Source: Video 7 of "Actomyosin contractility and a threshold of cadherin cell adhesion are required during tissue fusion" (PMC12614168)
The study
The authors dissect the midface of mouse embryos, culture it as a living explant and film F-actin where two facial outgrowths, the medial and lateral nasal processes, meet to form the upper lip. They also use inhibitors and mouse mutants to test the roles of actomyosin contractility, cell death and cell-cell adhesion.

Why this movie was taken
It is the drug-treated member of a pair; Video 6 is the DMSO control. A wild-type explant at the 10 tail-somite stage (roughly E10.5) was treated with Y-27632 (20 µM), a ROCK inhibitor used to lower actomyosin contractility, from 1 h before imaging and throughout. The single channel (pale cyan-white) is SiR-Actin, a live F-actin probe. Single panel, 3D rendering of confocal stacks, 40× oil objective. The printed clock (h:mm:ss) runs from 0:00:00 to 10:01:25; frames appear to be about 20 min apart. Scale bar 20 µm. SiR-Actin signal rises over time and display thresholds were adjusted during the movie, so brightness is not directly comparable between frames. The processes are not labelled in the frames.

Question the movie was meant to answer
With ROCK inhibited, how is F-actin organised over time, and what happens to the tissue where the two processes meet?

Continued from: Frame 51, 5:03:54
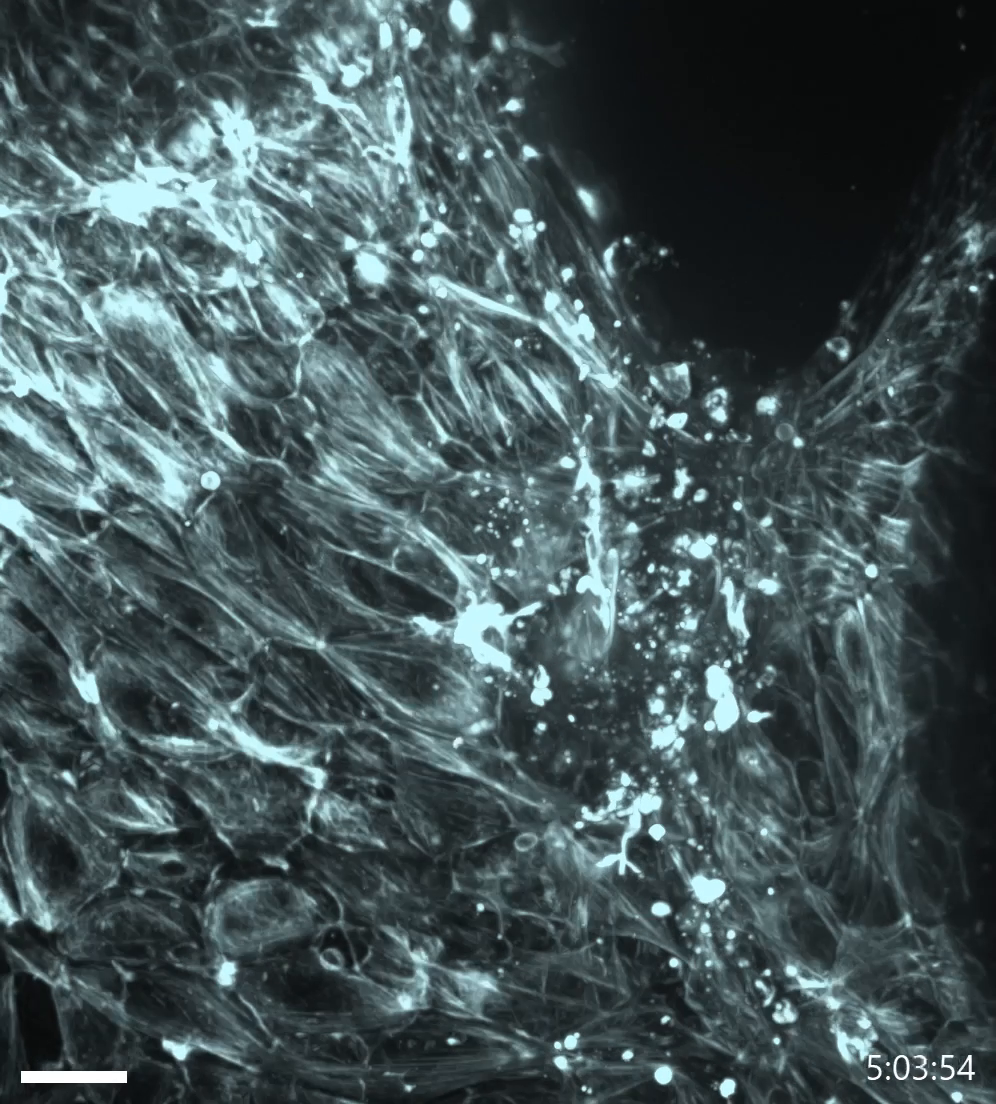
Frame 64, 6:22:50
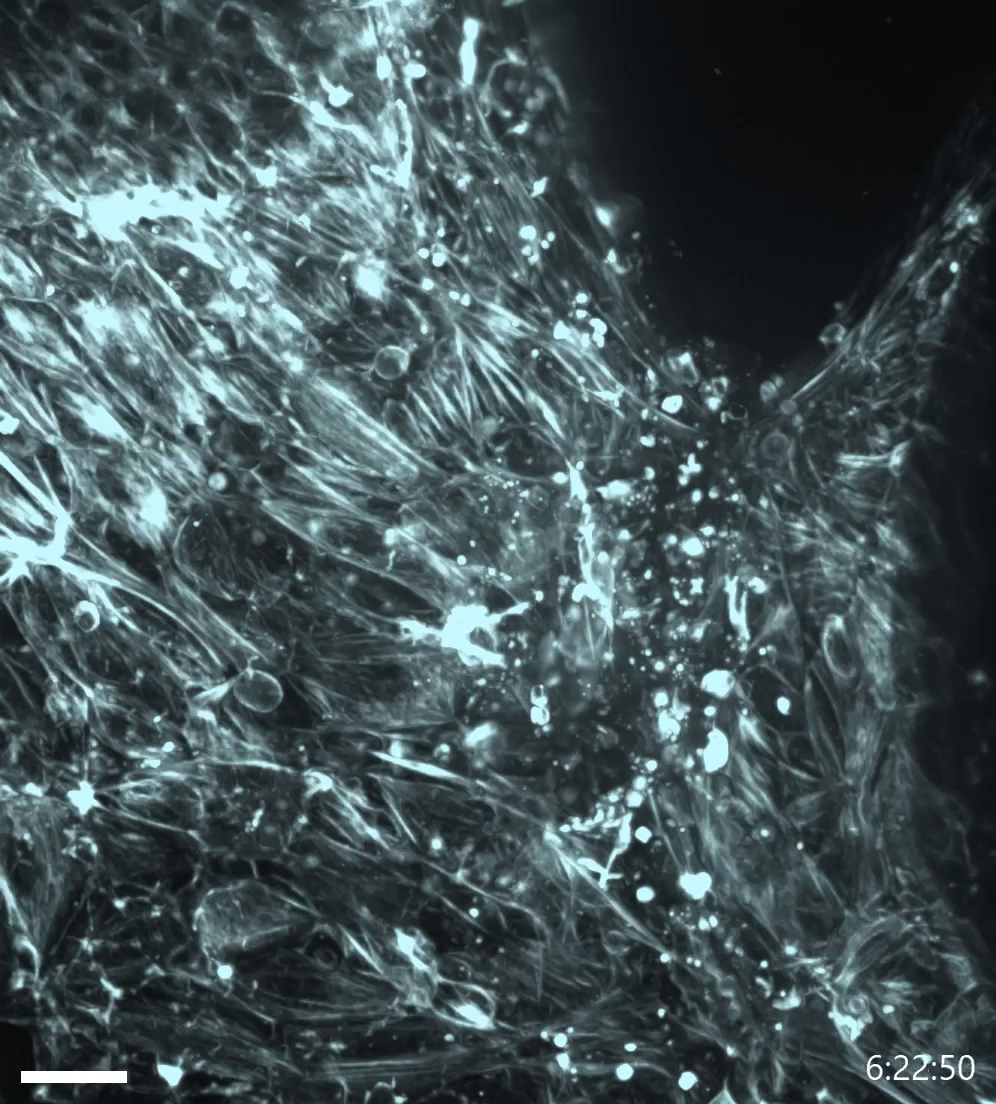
With ROCK inhibited, the loss of the outer cell layer appears to spread from the lower part of the broad sheet into its upper part. Polygonal junctional outlines there fade over the interval, most completely after about 5:58, leaving overlapping parallel bundles. Periderm-like cells are probably detaching or dismantling their junctions and uncovering basal cells, although rendering depth may contribute.

Smooth, thin-rimmed spheres up to about 8 µm wide appear within this sheet in the later part of the interval. They may be rounded cells or swollen blebs of dying ones; ROCK normally drives apoptotic blebbing, so passive swelling is plausible.

Away from the junction, thick bundles converge into a new star-shaped array, so bundled actin still reorganises in drug. The flank's compact foci have become indistinct among long parallel bundles, so they were not lasting anchors.

Debris on the two notch margins keeps nearly the same spacing, and bodies still fill the junction. Extensive surface remodelling has therefore not produced closure.

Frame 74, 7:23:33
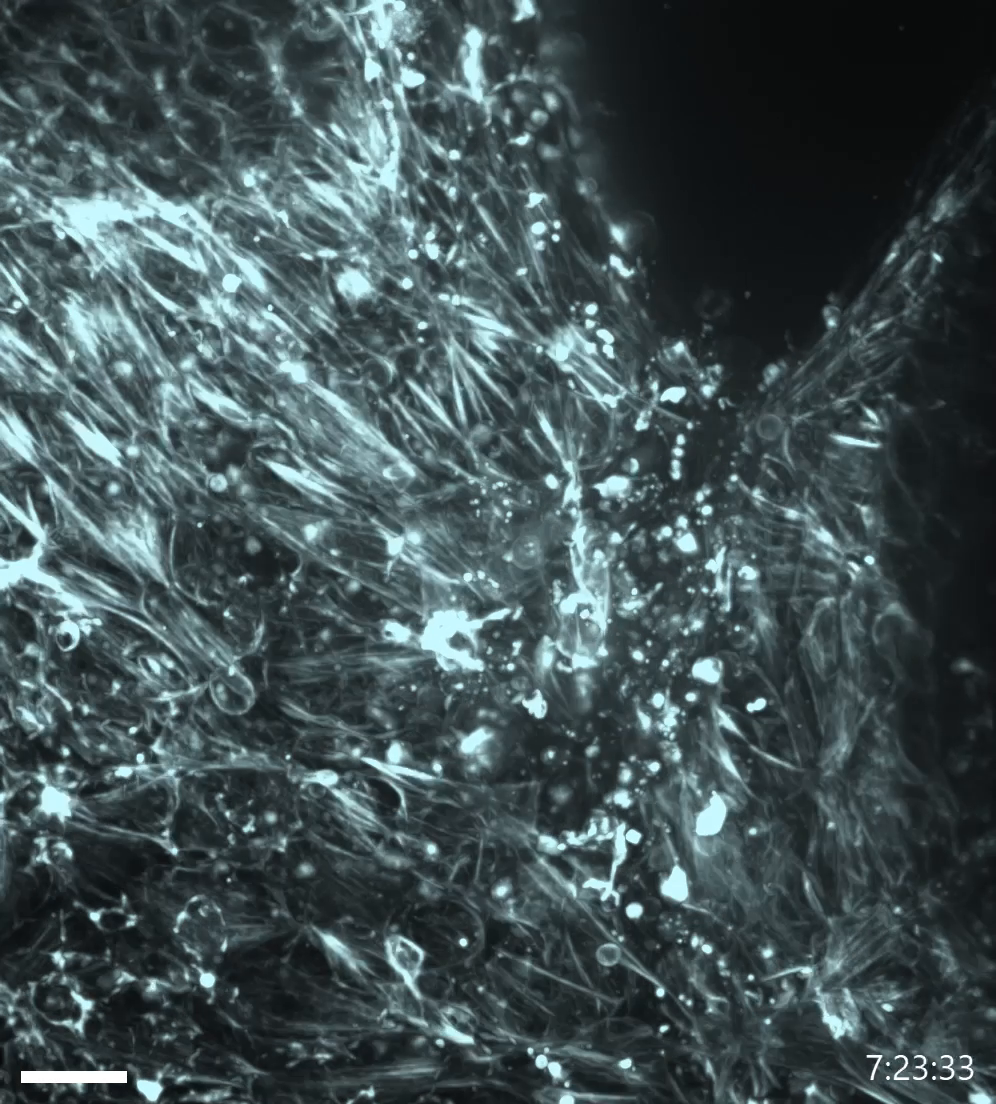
With ROCK inhibited, cells of the broad sheet are now losing their actin one by one, and still nothing joins the two processes. A dome-like, granular cell about 20 µm wide in the lower sheet loses its mesh, mostly between 6:41 and 7:05, leaving a clump-rimmed sphere about 9 µm wide. The rim clumps were already in place within its outline and keep their spacing, so the cell body probably retracted or lysed around a rounded core rather than shrinking evenly. Elsewhere, a 20 µm oval loses most of its fine filament mesh, leaving a partial rim around a dark area with pale spheres. This mesh probably belonged to a thin cell that retracted or lysed, though rendering depth may contribute.

The smooth spheres prove short-lived: one fades, and another deforms and gains an inner ring. This fits swollen, dying material better than healthy rounded cells.

The intense band along the upper border loosens into oblique bundles, and the star-shaped array's arms thin, so these concentrations were not durable pulling centres. Parallel bundles persist on both processes, but none spans the debris-filled junction. Both sides drift about 2–4 µm together. The upper notch narrows by roughly 4–8 µm as the flank's edge moves in and the opposite margin does not follow the drift; landmarks on either side of the junction come no closer, so this looks more like tilt or bulging of the notch margin than fusion.

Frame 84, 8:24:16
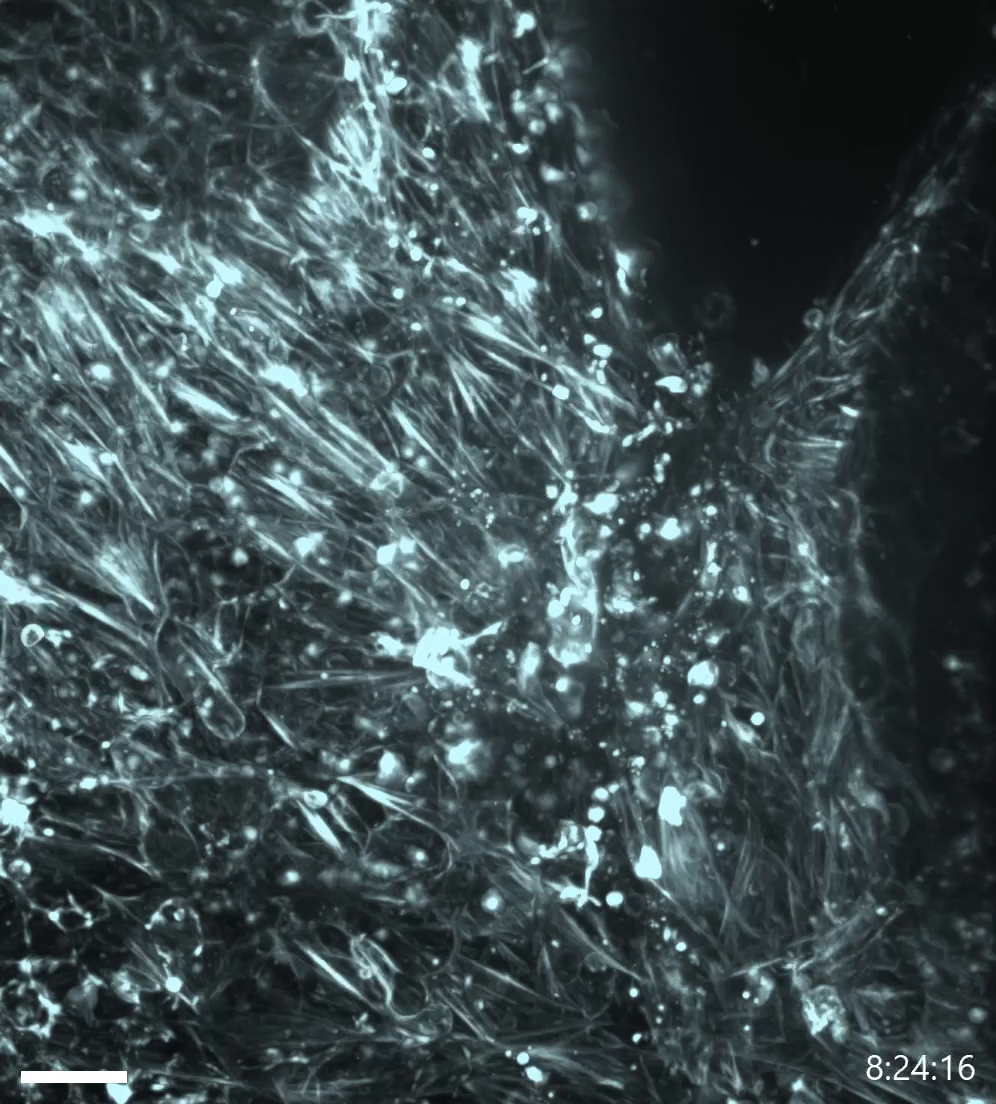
With ROCK inhibited, the broad sheet's remaining actin architecture is loosening and re-sorting cell by cell, while the notch stays open. The intense band along the upper border breaks into separate clumps. A long transverse bundle low in the sheet, which had lost about half its contrast by 7:23, persists only as a thin, beaded line as the rim of the dark cell beneath it fades. The cells there have probably lost the attachments that held these bundles together, though rendered depth could contribute.

Nearby, a rounded loop about 8 µm wide stretches along the bundles entering it into a slim capsule roughly 15 µm long. A living cell or protrusion could be elongating, or a loosened corpse could be pulled as tissue shifts. Smooth spheres beside the notch and lower junction disappear, again fitting short-lived dying material.

The flank moves about 4 µm toward the broad sheet, while the star-shaped body moves only 1–2 µm the same way, and the upper notch narrows by another 4–7 µm. This slight approach could be tilt, especially as tissue deeper in the sheet shifts about 5 µm. Debris still fills the junction, and no cable spans it.

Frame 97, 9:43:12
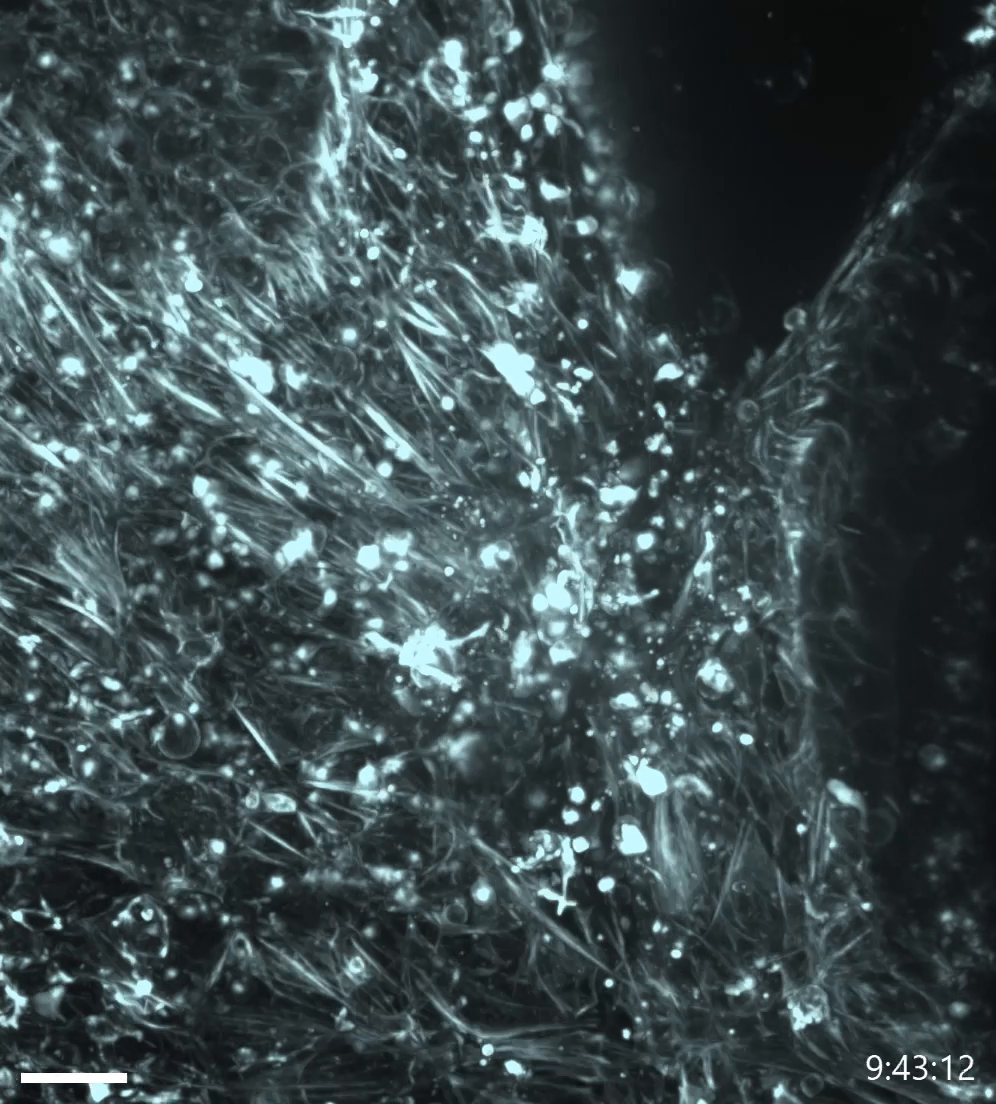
With ROCK inhibited, the broad sheet loses more of its ordered bundles and sheds or gathers more dying material, while the junction still does not close. Several parallel bundles in the upper sheet reduce to one long bundle about 30 µm long as the loop at its end disappears, and the transverse bundles beside the star-shaped body vanish. Those cells are probably losing anchorage, although rendered depth may contribute.

Bright rounded bodies keep accumulating across the broad sheet, by roughly a fifth in this interval, while along the junction their area has stopped falling. A clump close to 10 µm across appears beside the notch between 9:07 and 9:25; if it is the one seen at 9:43, it has moved about 10 µm into the sheet while the tissue moved about 1 µm, which fits loose debris better than local assembly. The slim capsule in the lower sheet is replaced by a thin-rimmed sphere about 8 µm wide; if it is the same object, it was more likely a loosened corpse than an elongating cell.

Outer cells on the flank fade, leaving a sharper border up to about 7 µm farther in, roughly half of it shared drift. The upper notch narrows by another 5–6 µm, yet the star-shaped body and flank landmarks stay about 70 µm apart, and no cable links them.

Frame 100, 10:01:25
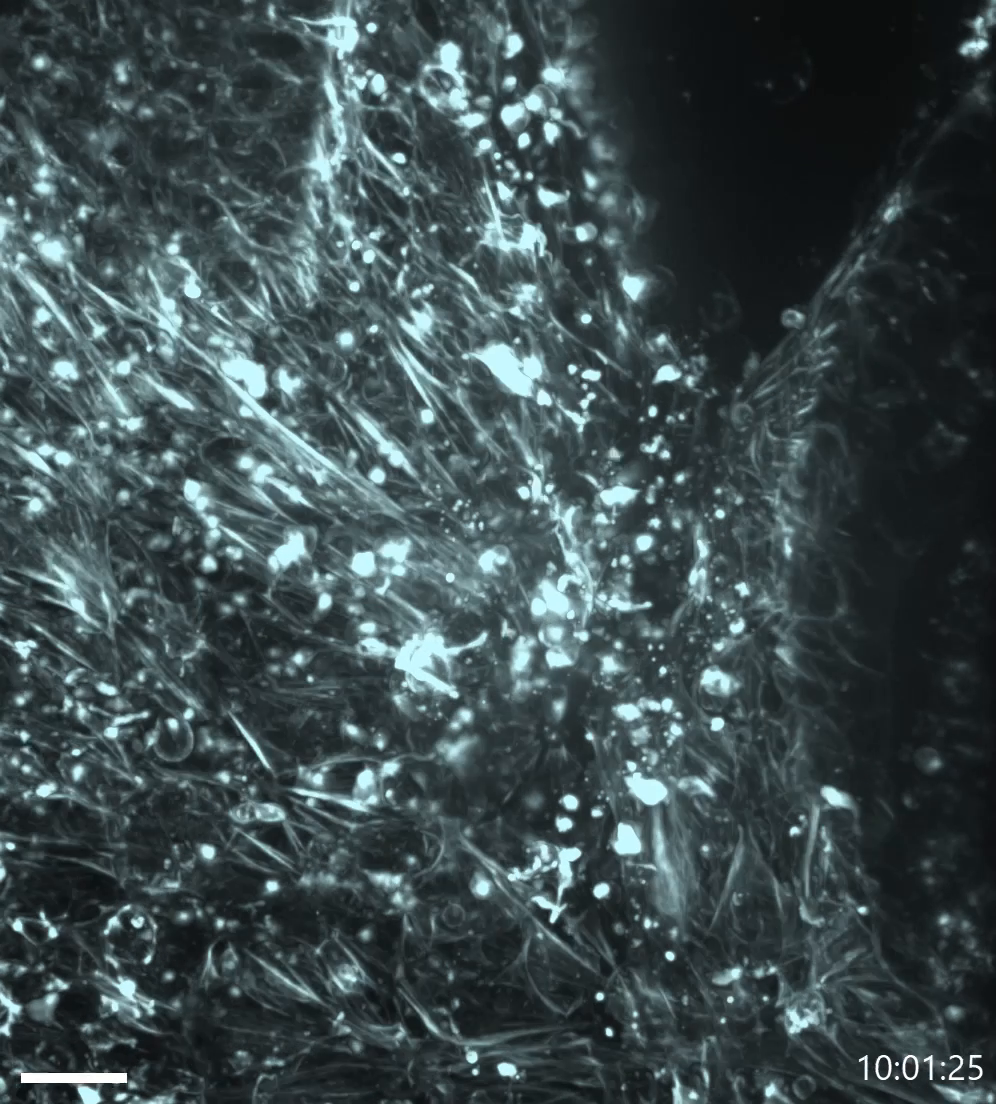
By ten hours in ROCK inhibitor, the epithelium is still rearranging its actin, yet the two processes have not joined into a continuous lip surface. In the upper sheet, neighbouring filaments show again beside the long bundle, forming a band roughly 45 µm long that runs toward the junction. My last note's loss of anchorage therefore does not hold for the whole sheet: some cells still keep or align bundles, though a shift in rendered depth could bring existing ones back into view.

The flank's sharp border fades among the faint, arching filaments outside it, so its sharpening was not lasting consolidation. In the lower sheet, a thin-rimmed sphere opens into a cup, consistent with a collapsing bleb or corpse.

The star-shaped body and flank shift only about 1 µm. About 25 µm of debris still separates the ragged actin streaks at the two edges of the junction. The paired DMSO explant ends with its processes joined along a thick, continuous actin bundle on the seam, although its notch also stays open. The missing seam bundle, more than the open notch, therefore fits a need for ROCK-dependent contractility, with one explant each and the caveat that Y-27632 can affect other kinases.

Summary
The medial and lateral nasal processes normally meet as two epithelia, form a seam and remove it so that mesenchyme can join across the lip. ROCK promotes myosin contraction, one candidate force for this. At 0:00 the processes already met below an open notch, with probable dying or shed cells crowding the junction. By 1:43 fine bundles stood out inside the flattened surface cells, and debris was thinning; its area fell about threefold by seven hours, then levelled off. From 2:44 to 3:45 bundles gathered into local foci, most of them temporary, and two ragged actin streaks appeared along the edges of the junction. Around 5:04 flattened, probably periderm-like cells lost their outlines, and by 6:23 this had spread across much of the broad sheet, leaving overlapping parallel bundles. Single cells then lost their actin, while rounded bodies accumulated across the sheet from about six hours.

At 10:01 debris still separated the processes. Landmarks on either side stayed 68–74 µm apart throughout. The notch's upper part did narrow, from about 50 µm at five to six hours to roughly 32 µm at ten. Tilt or bulging of the broad side could explain that.

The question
The movie answers this partly. With ROCK inhibited, F-actin begins as junctional outlines (0:00), shows as bundles within cells (1:43), gathers into local foci (2:44–5:04) and ends as overlapping bundles with few intact outlines (7:23, 10:01). The paired DMSO explant has thin strands along its seam at the start and a thick, continuous bundle there by 2:44, which lasts to ten hours. The drug-treated explant has only the two ragged streaks, about 25–30 µm apart, and debris and dark gaps persist between them at 10:01.

The lack of a seam bundle and of joining fits a need for ROCK-dependent contractility. The open notch is weaker evidence, because the DMSO explant also keeps one for ten hours. With one explant each, and far more debris in the treated one from the start, cause is not established. Debris hides the deeper seam, and F-actin does not report tension. In the secondary palate, loss of epithelial myosin likewise prevents proper seam removal (PMC9188751).

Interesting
1. Bundles persist and realign in drug, some pointing toward the junction, yet no continuous bundle forms along it. ROCK may be needed less for making bundles than for joining them across cells. MRCK-driven myosin or formins might maintain them; SiR-Actin, derived from jasplakinolide, might stabilise them, although it is reported to disturb actin dynamics only minimally (PMC8303455). The persistence is clear; the cause is uncertain. Test with phospho-myosin staining, MRCK inhibition, laser cuts and a genetically encoded actin reporter.

2. Flattened outer cells lose their outlines progressively after about 5:00. The DMSO explant does the same by about five hours, which argues against a drug-specific cause and favours periderm shedding, culture or imaging stress, or a change in rendered depth. I am moderately confident that cells are lost. Test by labelling periderm (for example keratin 6 or 17) with E-cadherin and comparing DMSO, drug and unimaged explants.

3. Junctional debris thins without fusion, while smooth, short-lived spheres appear and rounded bodies accumulate across the sheet, continuing to rise after those in the DMSO explant level off. Clearance may be separable from closure, with swelling lysis accompanying or replacing contractile blebbing; in the palate, removal of the seam does not require apoptosis (PMC9188751). Confidence is high for thinning and low for mechanism. Test with a live caspase reporter, a membrane-permeability dye, labelled phagocytes and drug washout.

